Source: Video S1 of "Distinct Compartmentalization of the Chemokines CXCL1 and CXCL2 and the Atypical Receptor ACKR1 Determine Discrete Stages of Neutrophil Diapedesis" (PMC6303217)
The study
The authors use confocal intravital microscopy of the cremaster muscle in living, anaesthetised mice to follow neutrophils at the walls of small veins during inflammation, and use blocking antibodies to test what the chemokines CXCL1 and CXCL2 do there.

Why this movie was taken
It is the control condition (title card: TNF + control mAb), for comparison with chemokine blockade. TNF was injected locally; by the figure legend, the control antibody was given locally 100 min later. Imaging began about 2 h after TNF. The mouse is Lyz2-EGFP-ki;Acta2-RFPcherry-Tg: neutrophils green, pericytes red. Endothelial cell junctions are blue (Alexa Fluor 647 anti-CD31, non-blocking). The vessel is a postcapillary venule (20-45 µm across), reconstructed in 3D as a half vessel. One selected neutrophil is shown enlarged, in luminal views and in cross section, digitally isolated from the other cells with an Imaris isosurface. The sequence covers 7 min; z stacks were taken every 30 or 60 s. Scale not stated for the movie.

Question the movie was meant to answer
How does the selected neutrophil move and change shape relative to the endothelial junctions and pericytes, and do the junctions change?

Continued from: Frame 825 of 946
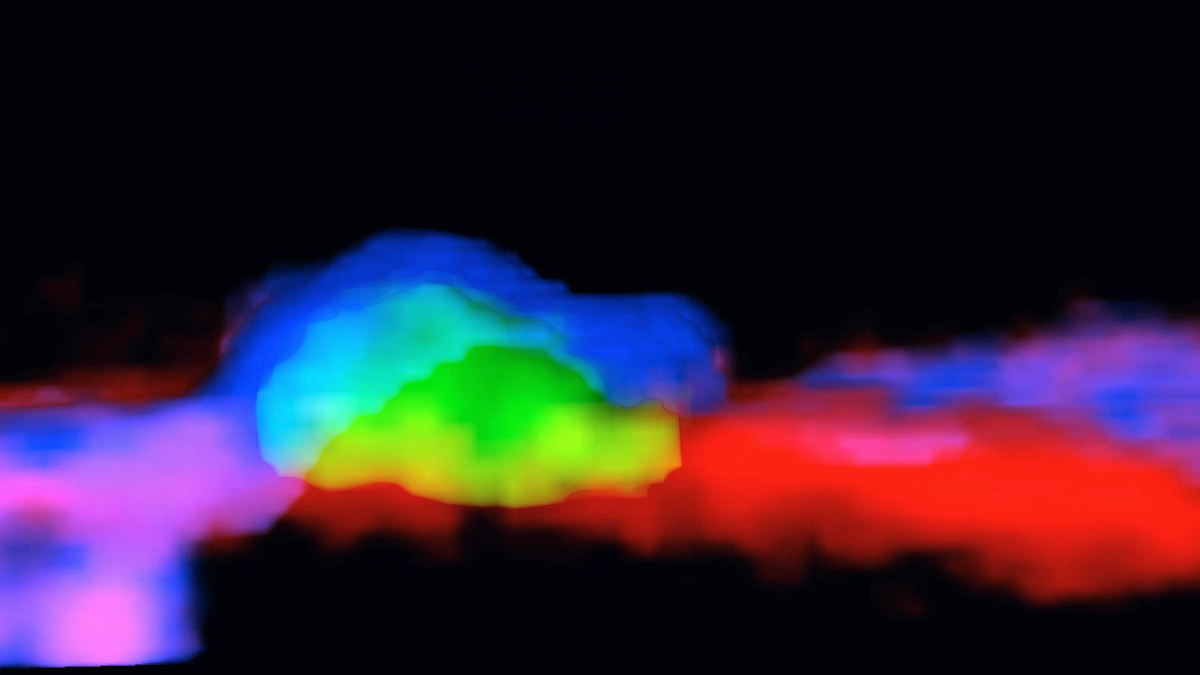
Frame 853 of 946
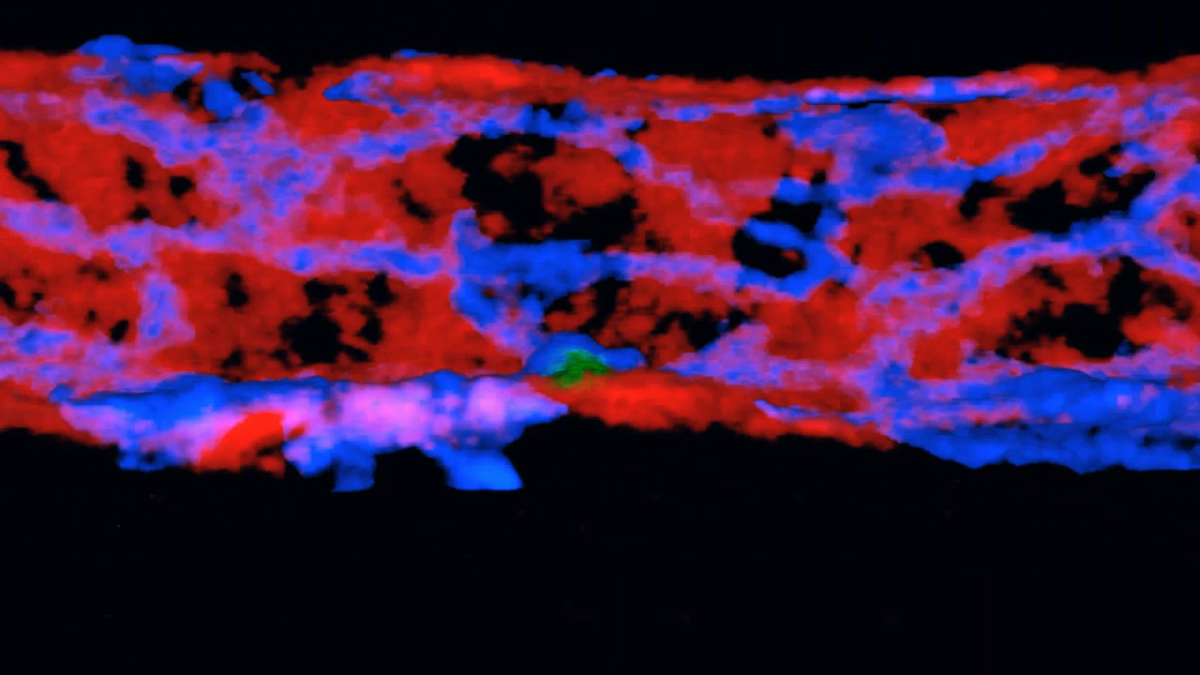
The neutrophil does not change: it keeps the same shape beneath the CD31 dome while the surrounding half vessel is restored and the view pulls back, so this shows no new movement or resealing. What it adds is context. The endothelium is raised into the lumen as a small, local dome over this one cell, while the venule around it keeps its shape.

Next to the dome, a CD31 border tapers toward the neutrophil's trailing end and stops just short. The CD31-poor interval therefore seems to interrupt a border line rather than cross a cell body, which modestly favours an unsealed pore, though foreshortening could mimic this.

The neutrophil's lower edge fades into pericyte signal, as expected if it lies against the sleeve. My earlier "continuous" pericyte layer holds only for the plane cut through the cell: dark gaps lie in the nearby wall. Some may be exit sites, but the cell has not been seen to reach one.

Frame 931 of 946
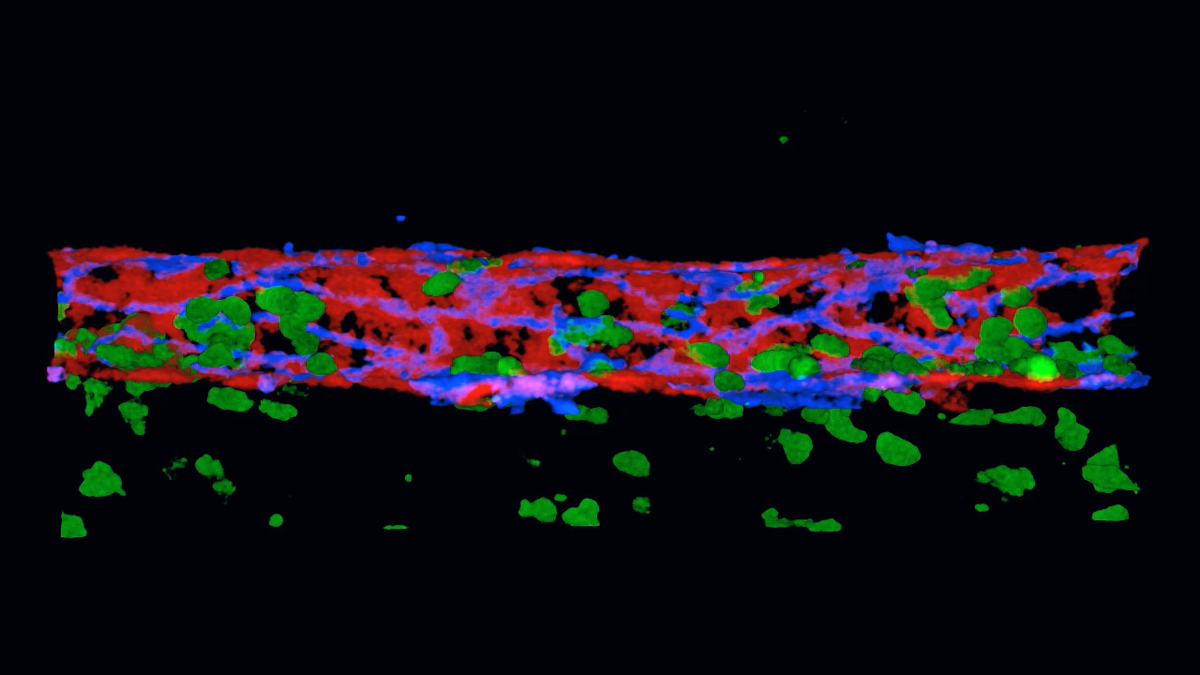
The neutrophils reappear around the selected cell, and although none moves while the view is held, their arrangement has changed since the opening view. The wall's CD31 and pericyte pattern is recognisably the same, but most cells outside the sleeve lie in new places and several along the wall have shifted, gone or arrived. Recruitment and tissue migration have therefore continued through the roughly 7 min sequence, though two views cannot trace any one route. The selected cell remains at the wall under its CD31 dome, one of many at different stages: some are rounded and fully exposed over the endothelium, while others lie outside the sleeve.

The cluster near one end is the most informative. CD31 strands pass across the face of some of its neutrophils, so at least part of it is probably beneath the endothelium. With the neutrophils hidden, the wall there showed large dark gaps in pericyte signal, which were also present, and also covered by neutrophils, at the start. That strengthens my early idea of a favoured exit site: in other TNF-stimulated cremaster venules, several neutrophils leave through the same spot (PMC9672103). Weak reporter signal or chance could also explain it, and no cell is seen passing through. The selected cell's passage beyond the pericytes also remains unseen.

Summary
Inflamed postcapillary venules recruit neutrophils from blood: the cells adhere to activated endothelium, cross at junctions, then must pass the pericyte sleeve. Here, about 2 h after TNF, neutrophils already occupy the wall and surrounding tissue (from frame 85), and by the end most outside the sleeve lie in new places (931). The selected neutrophil starts rounded on a CD31-labelled border (321-375) and broadens for two stacks. It pushes a thin foot beneath the CD31 layer, and the foot swells into a lobe while the luminal body shrinks (luminal view by 461; cross section 611-737). Actin protrusion and rear contraction probably drive this transfer. One displayed step then removes the last luminal part (477; replayed at 757), leaving a narrow CD31 break beside the cell. One step later a faint bridge spans the lower end of the break (503), and the cell reshapes beneath a raised endothelial dome (793). The luminal replay shows 14 stacks; over 7 min, that means about 30 s for most steps. The foot appears after about 1.5 min and the lumen is clear about 4.5-5 min later, unless stacks were left out. Exit past the pericytes is not seen.

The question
The movie answers partly. It clearly shows the neutrophil moving one way from lumen to subendothelial space, changing from round to dumbbell to compact (341, 461, 477 from the lumen; 611, 725, 737, 757 in section). It ends between endothelium and pericytes, without visible reversal or sustained crawling along the sleeve. Junctional change is less certain: a narrow CD31 break appears at the crossing site (477) and is faintly bridged at one end (503), but most of it stays as wide and is still present at 539, and the cross-sectional interval does not fill (793-825). A weak CD31 link nearby also came and went, so the bridge could be signal fluctuation. Complete resealing is therefore not shown. One control cell cannot reveal what CXCL1 or CXCL2 does.

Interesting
1. The endothelium arches over the neutrophil, briefly appears bare at its top, and settles as the cell's tail thins (713-793). In other cremaster venules, endothelial domes over emigrating neutrophils were found to retain barrier function (PMC2250804). Whether this dome seals the pore is a guess. Imaging a circulating fluorescent dextran with a membrane-labelled endothelium would test it.

2. The luminal remnant shrinks behind a narrow neck without the front advancing, while the dome rises, then disappears within one displayed step (737-757). Rear contraction may take over as the front stalls, perhaps after the nucleus passes. The shape change is clear, the mechanism uncertain. Faster imaging with nuclear and myosin reporters, plus neutrophil-specific myosin disruption, would test it.

3. A neutrophil cluster overlaps large gaps in pericyte signal at both the start and the end (241-251, 881-931), with CD31 strands across some cells. This could be a shared exit site, like the hotspots seen near mast cells in other TNF-stimulated venules (PMC9672103), but confidence is low, because weak reporter signal or chance could explain it. A second pericyte marker, a mast-cell label, longer tracking and comparison with randomised positions would test it.

